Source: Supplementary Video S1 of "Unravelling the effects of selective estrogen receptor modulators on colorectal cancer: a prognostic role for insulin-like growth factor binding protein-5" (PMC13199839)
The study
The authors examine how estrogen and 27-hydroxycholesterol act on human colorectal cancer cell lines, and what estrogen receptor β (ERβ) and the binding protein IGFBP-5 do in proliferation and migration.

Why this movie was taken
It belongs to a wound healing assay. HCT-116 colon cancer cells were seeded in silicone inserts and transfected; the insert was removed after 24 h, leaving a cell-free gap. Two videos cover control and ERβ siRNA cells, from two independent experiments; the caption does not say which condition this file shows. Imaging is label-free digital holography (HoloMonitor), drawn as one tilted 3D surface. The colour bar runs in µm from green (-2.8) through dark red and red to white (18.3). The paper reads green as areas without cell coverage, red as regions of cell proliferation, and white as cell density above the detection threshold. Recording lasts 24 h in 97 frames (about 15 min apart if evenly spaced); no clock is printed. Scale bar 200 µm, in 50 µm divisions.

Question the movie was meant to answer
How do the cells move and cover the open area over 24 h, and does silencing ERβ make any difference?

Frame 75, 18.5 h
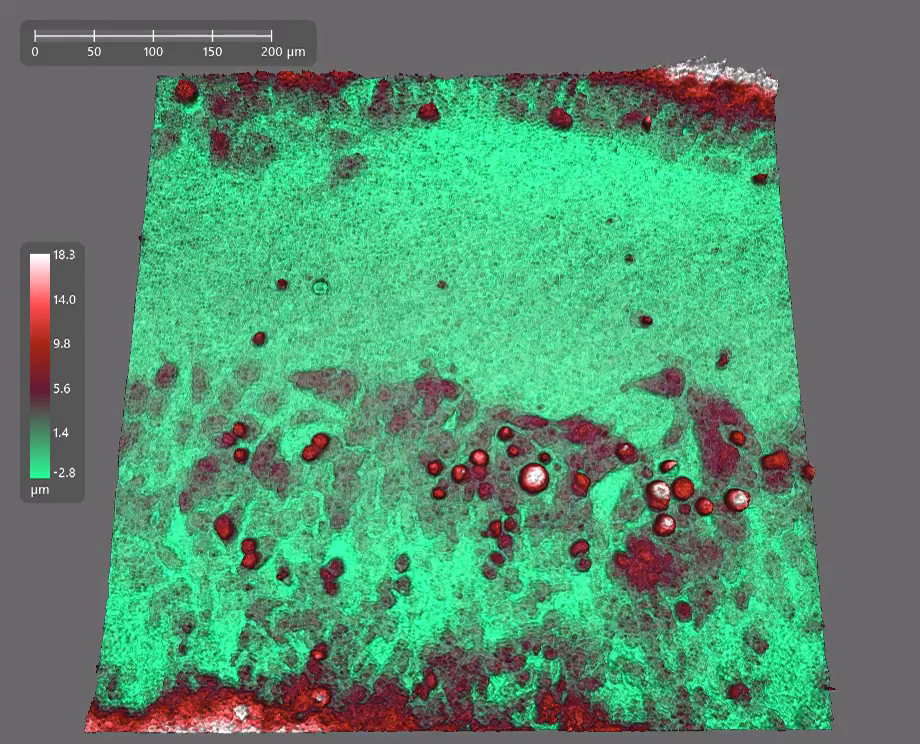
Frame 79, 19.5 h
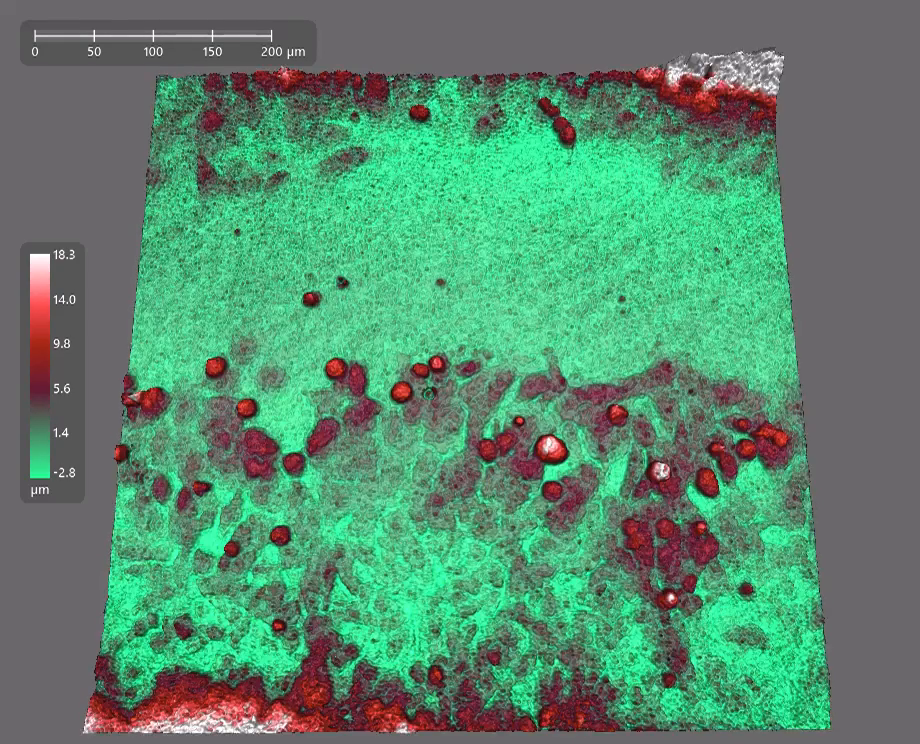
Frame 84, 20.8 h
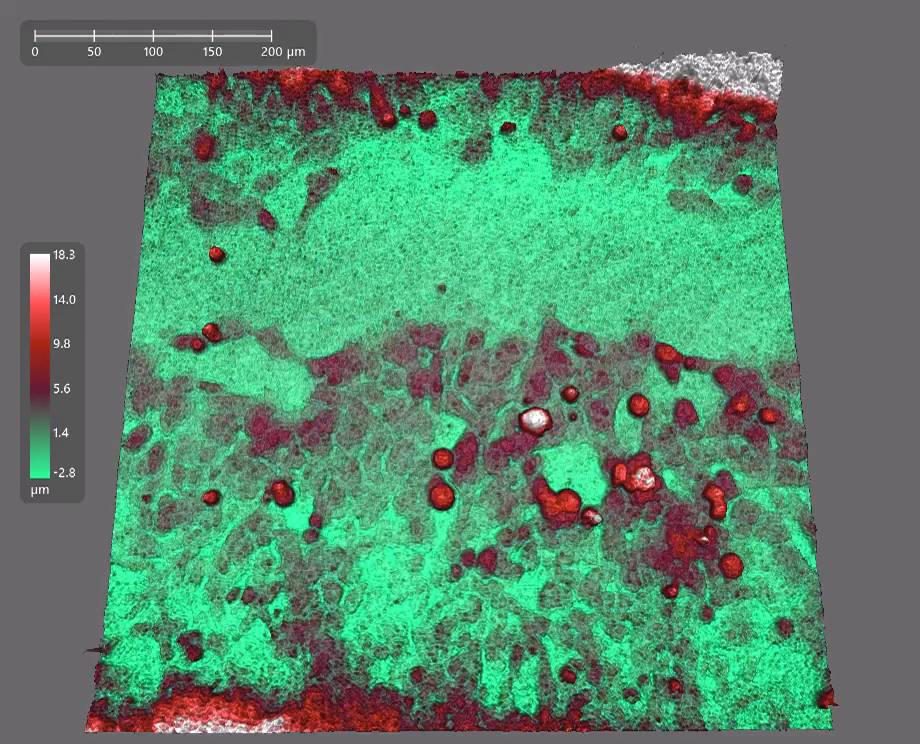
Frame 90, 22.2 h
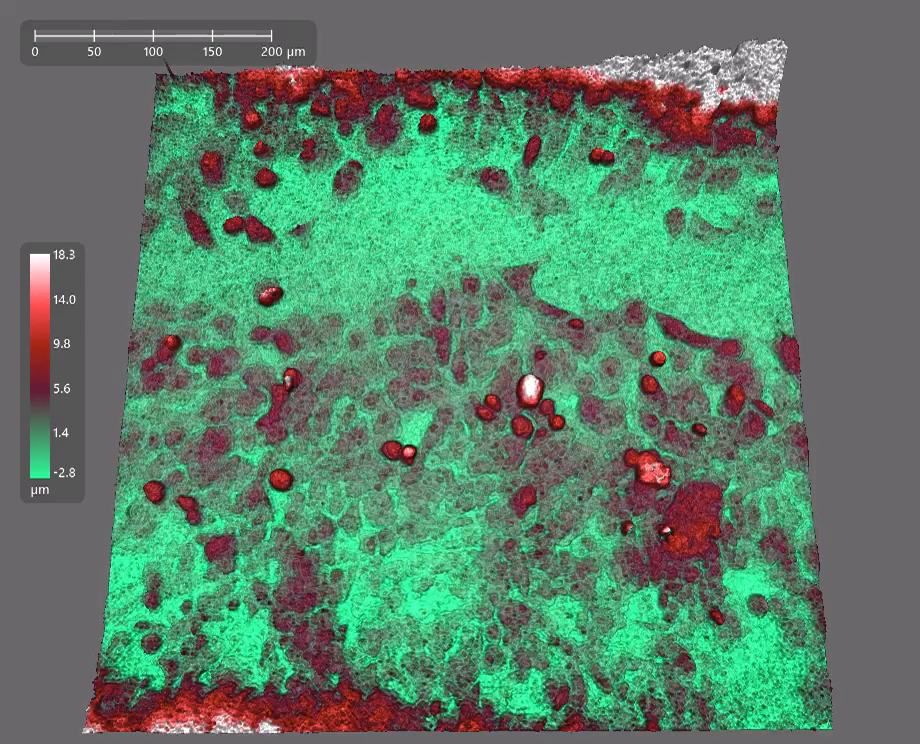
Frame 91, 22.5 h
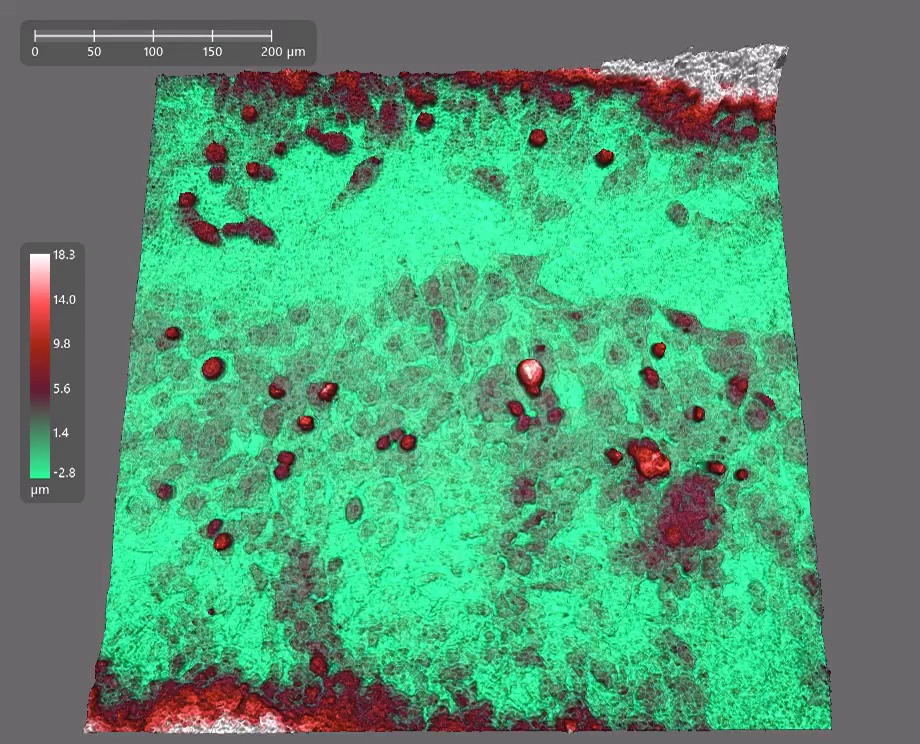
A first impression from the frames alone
A stationary raised mound forms within a sheet that moves past it. Seen: from 18.5 h a patch of raised cells persists in the right rear. A tall, lobed body beside it is present from about 19 h and stays in nearly the same place to 24 h. Over the same hours the largest rounded cell, about a hundred µm away, moves forward with the sheet. The patch grows taller and more continuous by 21.8-22.2 h and keeps its place to the end, and the widest bare area at 24 h is also on the right. Inference: a local multilayer or jammed, strongly adherent island may be anchoring this part of the sheet, which would make closure uneven. HCT-116 cells are known to pile into islands, but a mound that stays fixed while its neighbours migrate was not developed in the notes. A reading of height as proliferation would score this region as growth.

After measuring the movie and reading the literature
A cell mound lags in a closing sheet
In one film of a closing colon cancer cell layer, a raised patch stays nearly in place while cells at the same depth creep forward a few micrometres an hour, but what holds it is untested, and slow raised patches appear in all four of the paper's wound films.

What cannot be tested comes first: there is no layer count, no adhesion marker and no usable single-cell track inside the mound, so what holds it is unknown. It is one mound in one film.

The mound is real. With perspective removed and colours turned back into heights, it is present in 27 of 27 frames from frame 71, rising from about 3 to 4.5 µm above the rear sheet while a same-depth neighbour is mostly below 1 µm. The measure is relative, so the baseline jump at frame 91 does not make it. Its centroid moves 0.0 ± 0.9 µm/h, or 2.1 ± 1.0 forward with the tall body masked. Rounded cells gather beside it and join it.

The reader's contrast with a migrating cell overstates the case. That cell moves at 21.6 µm/h because it rides with the front; sheet speed falls from about 12 µm/h near the front to under 1 at the back. Depth-matched, the sheet moves about 4-7 µm/h.

Is there still a lag? The evidence is mixed. Texture in the mound's columns averages 6.5 ± 3.1 µm/h, no deficit, and tracers in frames 75-90 show none. But the centroid is slower than the middle sheet, and in frames 82-97 the three mound columns are the slowest of 13 at two depths, though not at a third. I take a small late lag as likely.

Does it hold the sheet back? The front advances at 19.2 µm/h directly ahead at x 440, and 17 at x 470-520, against about 21 on the left. The right already lay behind before the mound formed, and far-sheet cells contribute to the uneven gap. A brake is possible, not shown.

Persistent raised interior patches occur in 4 of 4 movies. Of nine measured, three have no forward drift and this one is the most stationary; the lag was not tested elsewhere. The nearest opened work describes multilayer domains that arise locally and grow in MDCK cultures; slow rear ranks are also known. Left as new is the setting.

The paper, whose Figure 9 and supplement I checked, does not mention it and declined to quantify closure. Its legend reads red as proliferation, which a pile-up would mimic. By eye, the 0, 12 and 24 h knockdown panels match about frames 3, 31-32 and 49-50 of this film, so the time axis is uncertain by up to two-fold and this film's near-closure is not in that figure.

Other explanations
1. Jammed or strongly adherent island that holds back this part of the sheet, about 15%. For: late lag in the patch columns, stationary centroid, right front at 17 against about 21 µm/h. Against: at x 440 the front moves at 19.2, overlapping the left intervals; patch texture shows no deficit over the whole period and tracers show none in frames 75-90; the right front already lay behind before the patch formed; far-sheet cells contribute to the uneven gap. No adhesion data.

2. Single layer of thicker, rounded or contracted cells, no stacking, about 15%. For: many rounded cells; a hole opens and closes beside it in frames 82-86; phase height cannot count layers. Against: a continuous body lasting 27 frames.

3. Height artefact, debris on top, or fixed optical blemish, about 5%. For: baseline jump at frame 91; a grossly corrupted frame 31 in another movie. Against: absent at frame 66, changes shape with visible cell outlines, keeps its relative height across the jump.

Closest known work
PMC13768340 (opened, passages), nearest: multilayer domains arise at dispersed sites and grow in MDCK cultures, with the idea extended to mouse intestinal cancer organoids. Same: local raised origins that persist and grow. Differs: 3D imaging with layers counted, no wound closure, not HCT-116. Left as new: only the setting, one mound behind an open HCT-116 front, with a late lag.

PMC7591531 (opened, passages): MDCK sheets released from a barrier are fast at the edge and slow, jammed in the bulk. Same: the depth gradient. Differs: cell type, no mound.

PMC11378474 (opened, passages): review of overcrowding leading to jamming or extrusion. General route only.

PMC10112887 (not opened, abstract): model of extrusion at defects.

Seven searches returned no fixed mound in a closing HCT-116 sheet; the titles and abstracts searched may miss one.

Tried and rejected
- Large rounded cell as control: it rides with the front.
- Velocimetry at 30 and 60 min lags: many windows decorrelate.
- Automatic tracking of rounded cells: few tracks at patch depth, mixed directions.
- Texture-threshold front and gap widths: contaminated by floating cells and the baseline jump. Replaced by a step fit near a hand-read guide, which depends on that guide. Gap width at 24 h not reliably measured.
- My own first conclusion that any lag is within error: withdrawn, because the centroid comparison and late tracers go against it.
- First script returned nothing; replaced by a check.

